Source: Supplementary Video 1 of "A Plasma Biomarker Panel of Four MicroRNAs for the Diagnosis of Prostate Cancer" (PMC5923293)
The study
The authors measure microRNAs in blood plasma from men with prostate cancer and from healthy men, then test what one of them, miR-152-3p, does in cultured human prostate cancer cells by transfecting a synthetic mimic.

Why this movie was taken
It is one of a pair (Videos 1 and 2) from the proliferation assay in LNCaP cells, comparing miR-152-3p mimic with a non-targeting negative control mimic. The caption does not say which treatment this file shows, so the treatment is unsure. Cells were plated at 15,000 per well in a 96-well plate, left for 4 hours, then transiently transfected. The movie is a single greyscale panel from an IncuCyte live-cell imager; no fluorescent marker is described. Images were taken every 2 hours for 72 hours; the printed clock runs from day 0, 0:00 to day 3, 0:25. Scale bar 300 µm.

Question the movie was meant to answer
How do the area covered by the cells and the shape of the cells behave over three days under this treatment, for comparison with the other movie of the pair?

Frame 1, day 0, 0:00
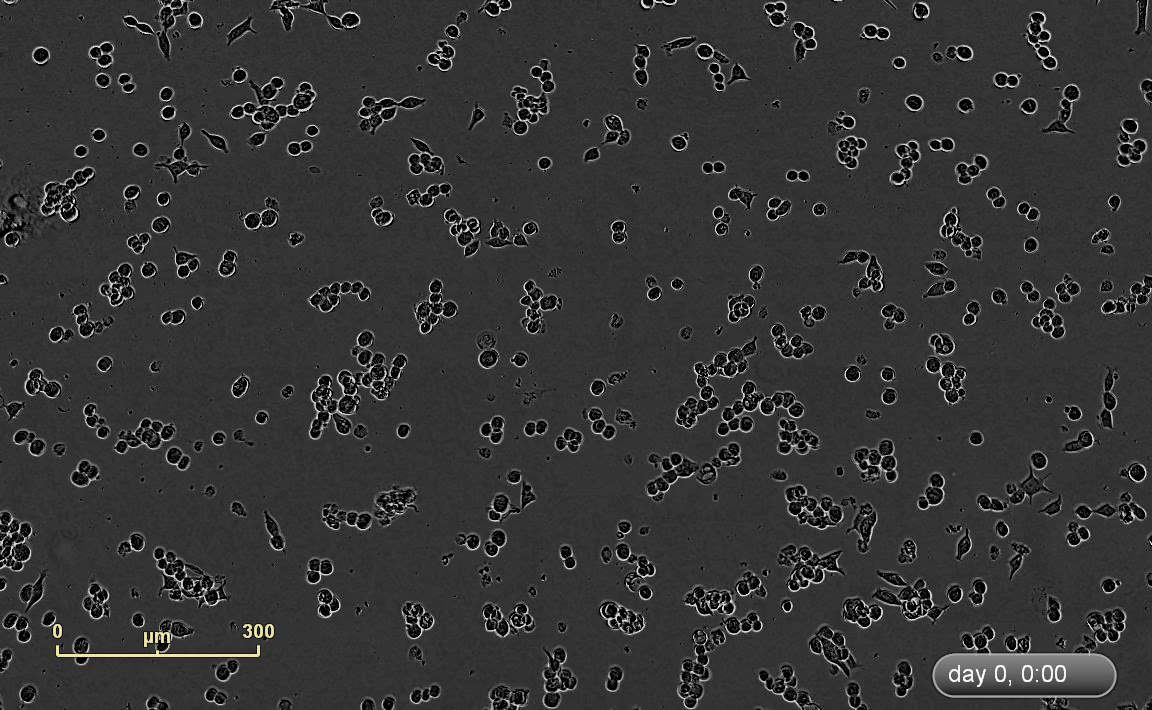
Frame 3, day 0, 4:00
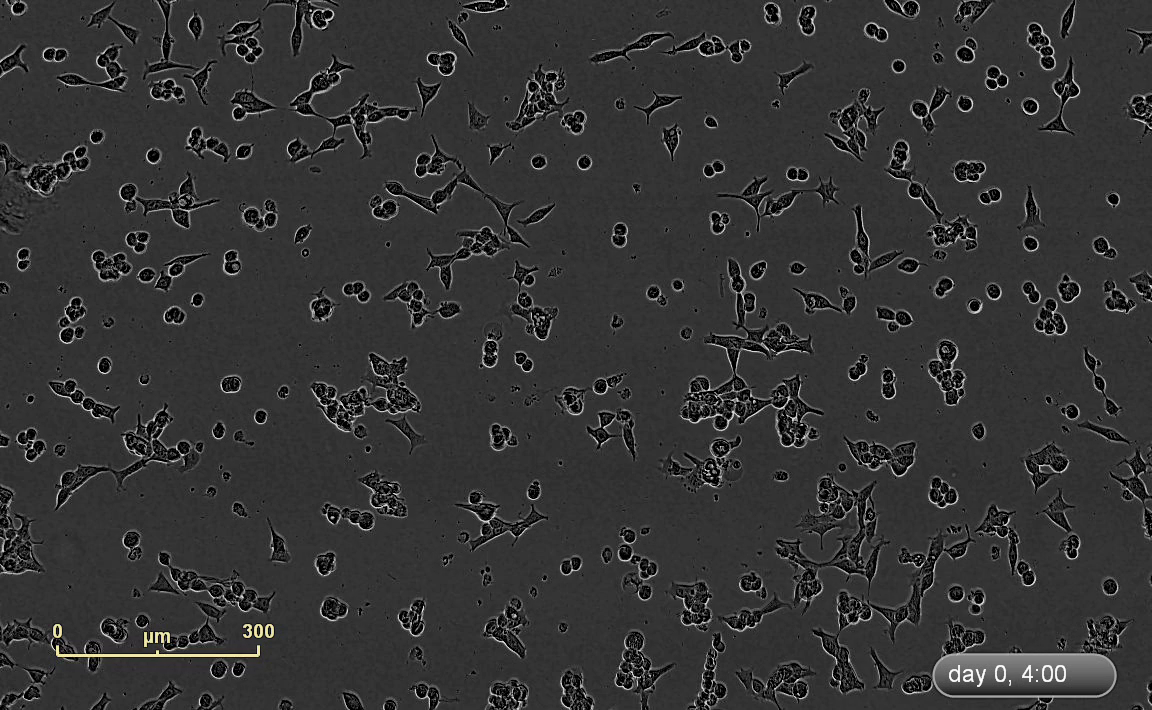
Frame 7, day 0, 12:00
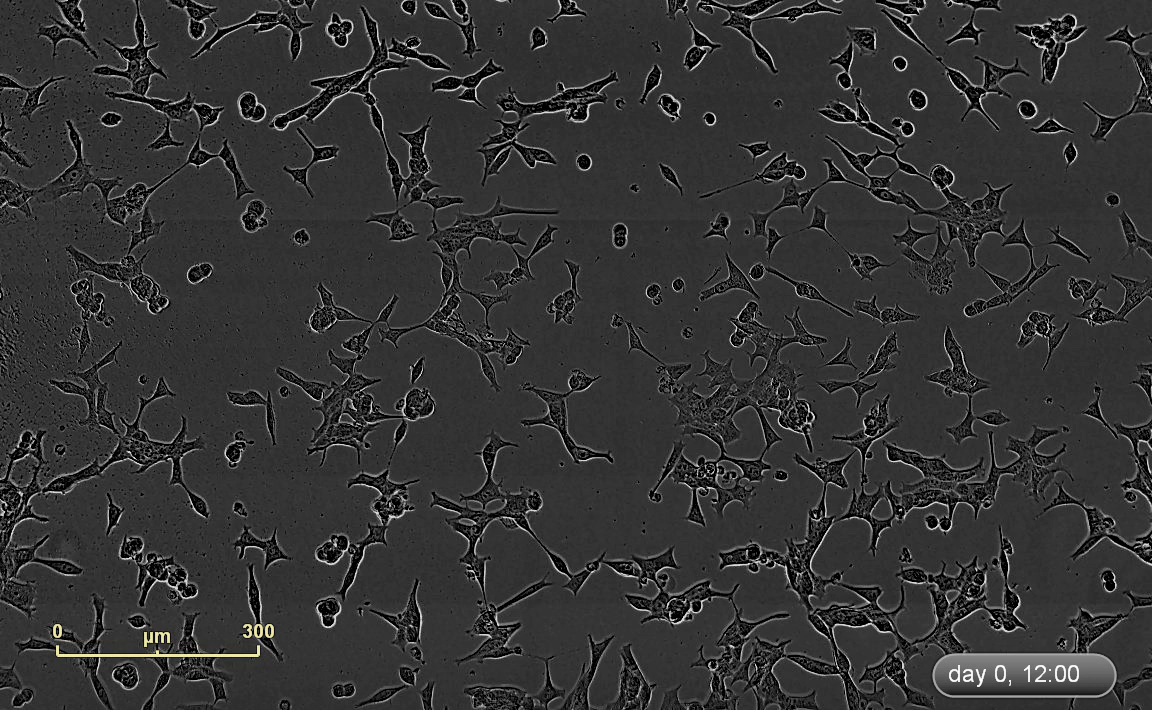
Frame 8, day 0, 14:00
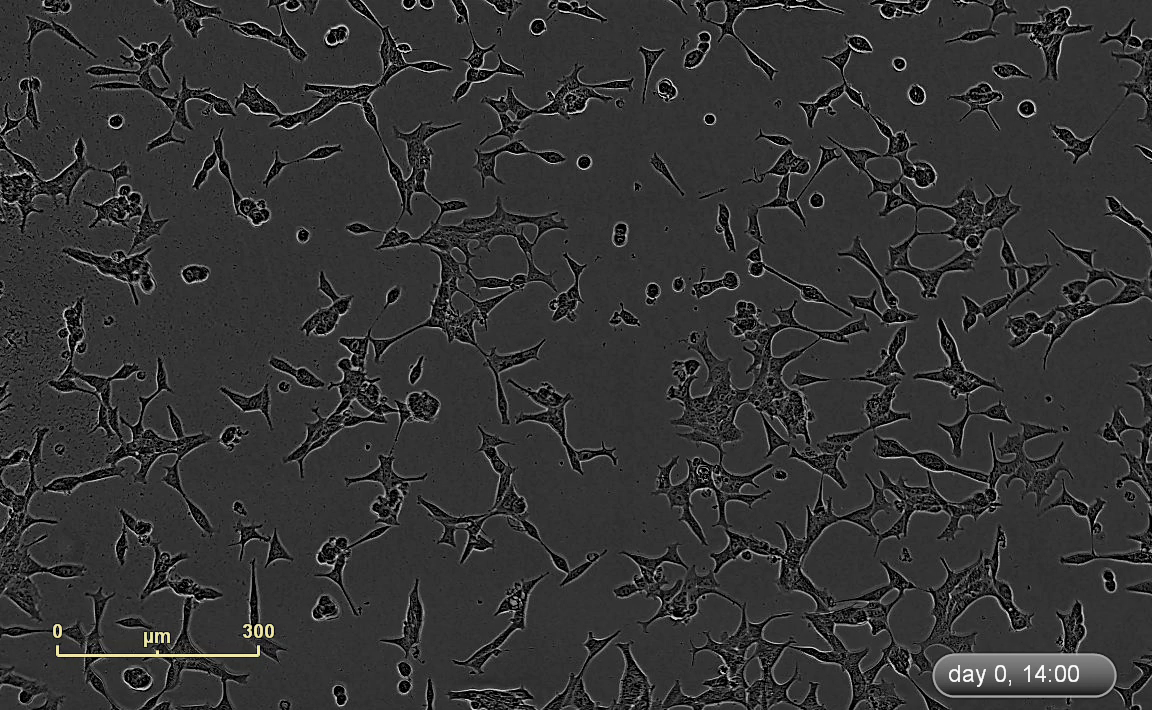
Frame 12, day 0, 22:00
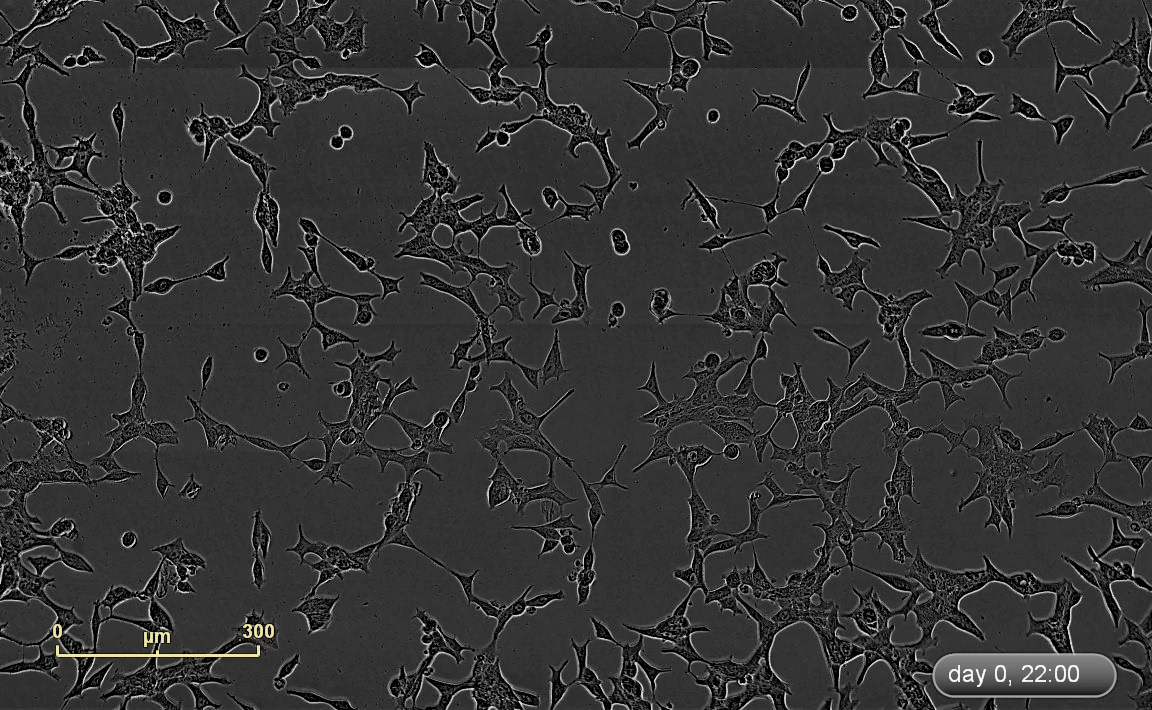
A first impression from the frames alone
Cells that spread faster early become the slower to cover the plastic, so the two wells' curves cross. Seen in frames (estimates from my notes): these cells reach about 38% cover at day 0, 12:00, while the paired well is at 31% after an equal start. They then stay at 38% until day 1, 2:01, by which time the paired well is at 46%. A general transfection injury or poor attachment should slow spreading from the start, which is not what happened. Inference: early spreading and later growth are controlled separately here. Either the cells commit early to a flat, tense, slowly cycling state, or the early lead is well-to-well variation in seeding and settling, with the treatment acting only after about 12 hours. A lead at 12 hours is early for loss of microRNA target proteins, so chance or a handling difference remains a strong alternative.

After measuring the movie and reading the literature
Early spreading lead vanishes when wells are averaged
In the one pair of filmed wells, the slower-growing prostate cancer cells cover slightly more plastic at 12 hours and are overtaken soon after, but the paper's averages over many wells show no early lead, so the crossing is best read as chance differences between two fields of view.

The test this claim most needs, individual curves from replicate wells, cannot be run: they are unpublished. The nearest substitute, the paper's averaged curves, goes against it.

Freshly plated cells cover plastic first by flattening and later by multiplying. The first reader saw the eventually sparser well (Video 1) flatten faster, stall, and be overtaken.

In this one pair the pixels broadly agree. Cover starts equal (23.2 and 22.7%), is 37.2 v 32.8% at 12 h, crosses at about 15-19 h in four settings, and reaches 40.3 v 46.3% at 26 h and 78 v 95% at 72 h. The later divergence exceeds the variation across each field: from 26 h the tile intervals I computed exclude zero.

The early lead is weaker. Its 12 h interval is -0.6 to +8.7 points. Video 1 then has higher contrast and granular background at its left edge that the mask partly counts as cells. When thresholds follow each frame's contrast, the lead is 2.2-3.8 points and only 3-4 of 6 image columns favour Video 1. Omitting the left 250 px leaves 0.6-1.6 points. Evidence the other way: omitting 400 px leaves 2.1-2.9, strict fixed thresholds give 5-6 points with 6 of 6 columns, and no setting reverses the lead at 12 h. A small real difference between these two fields is therefore likely. Whether more cells were seeded in Video 1 is unsettled: 440 v 369 by one detector, 464 v 451 by another.

Replication is what matters. Videos 3 and 4 are scratch wounds. Fig 5a pools three experiments with six replicates: the curves start together, and by eye the mimic is ahead at 12 h, about 65 v 56%. The averaged control never leads. Fig 5b labels the sparse well as control, so Video 1 is, by inference, the control. The first reader's refutation, no consistent early lead, is met at the level of averages; an occasional crossing well is not excluded.

What remains is ordinary. The averaged control also slows near 18 h, plausibly when flattening ends, which is inference. A flat, slowly cycling state is untested, and the negative tile correlation shares a time point, so it cannot support one. Target mRNAs were measured only at 72 h (Fig S8).

It is already in print that IncuCyte scratch readouts do not separate motility from proliferation (PMC4506581). Another group found miR-152-3p lowers LNCaP viability (PMC5870254), so the treatment effect itself is disputed; that is separate. Verdict: a small lead in 1 of 1 pair, not shown to be a repeatable effect.

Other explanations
1. Early spreading and later growth separately controlled, with a flat, slowly cycling state (about 4%). For: early gain and 12-26 h gain correlate negatively across 24 tiles in Video 1 (rho -0.52, p 0.009). Against: both gains contain the 12 h measurement, so noise and the transient edge texture create such a correlation; Video 2 gives rho -0.27, p 0.20; averages lack the lead. Cycling and tension were not measured.
2. Mimic briefly delays spreading, then speeds coverage (about 4%). For: Video 2 lags at 8-14 h in 1 of 1 pair. Against: the averaged mimic is ahead in that window.
3. Segmentation, texture or contrast alone (about 5%). For: the 12 h lead falls to 0.6-1.6 points with adaptive thresholds and no left 250 px. Against: it never reverses at 12 h, and returns to 2.1-2.9 without the left 400 px.
4. More cells in Video 1's field: a component of the best explanation, not separately scored. For: 440 v 369. Against: 464 v 451 and equal starting cover.

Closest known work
Nearest: PMC5923293 (source; opened): same assay; the late difference and control knee are plotted; differs in that the averaged control never leads. What is left as new is only a transient crossing in one pair of fields.
PMC5870254 (opened): miR-152-3p precursor lowered LNCaP MTT viability at 24-72 h with S and G2/M accumulation, the opposite direction; transfected after overnight adhesion, so early spreading is not examined.
PMC4506581 (opened): standard IncuCyte scratch readouts do not separate motility from proliferation; counts cells to do so. Same caution, different assay.
PMC10564233 (opened): IncuCyte assay in prostate lines including LNCaP; confluence loses accuracy with clustering and high density; no crossing in the passages read.
PMC4116499 (abstract only): ectopic miR-152 decreased growth, migration and invasion; no spreading kinetics in the abstract.

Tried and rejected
A wide-window mask included halos and put starting cover near 30-39%; replaced by a tighter mask with the same crossing. Contrast as the whole cause: adaptive thresholds shrink but do not remove the lead. Left-edge texture as the whole cause: dropping 250 px nearly removes it, dropping 400 px does not. Rounded-cell counts for seeding (a check gave no output; 19, 27): contrast-dependent, inconclusive. Tile correlation: rejected, shared time point. Drift: rejected. Nuclear counts: no nuclear marker. Five literature searches: no report of this crossing among the hits.

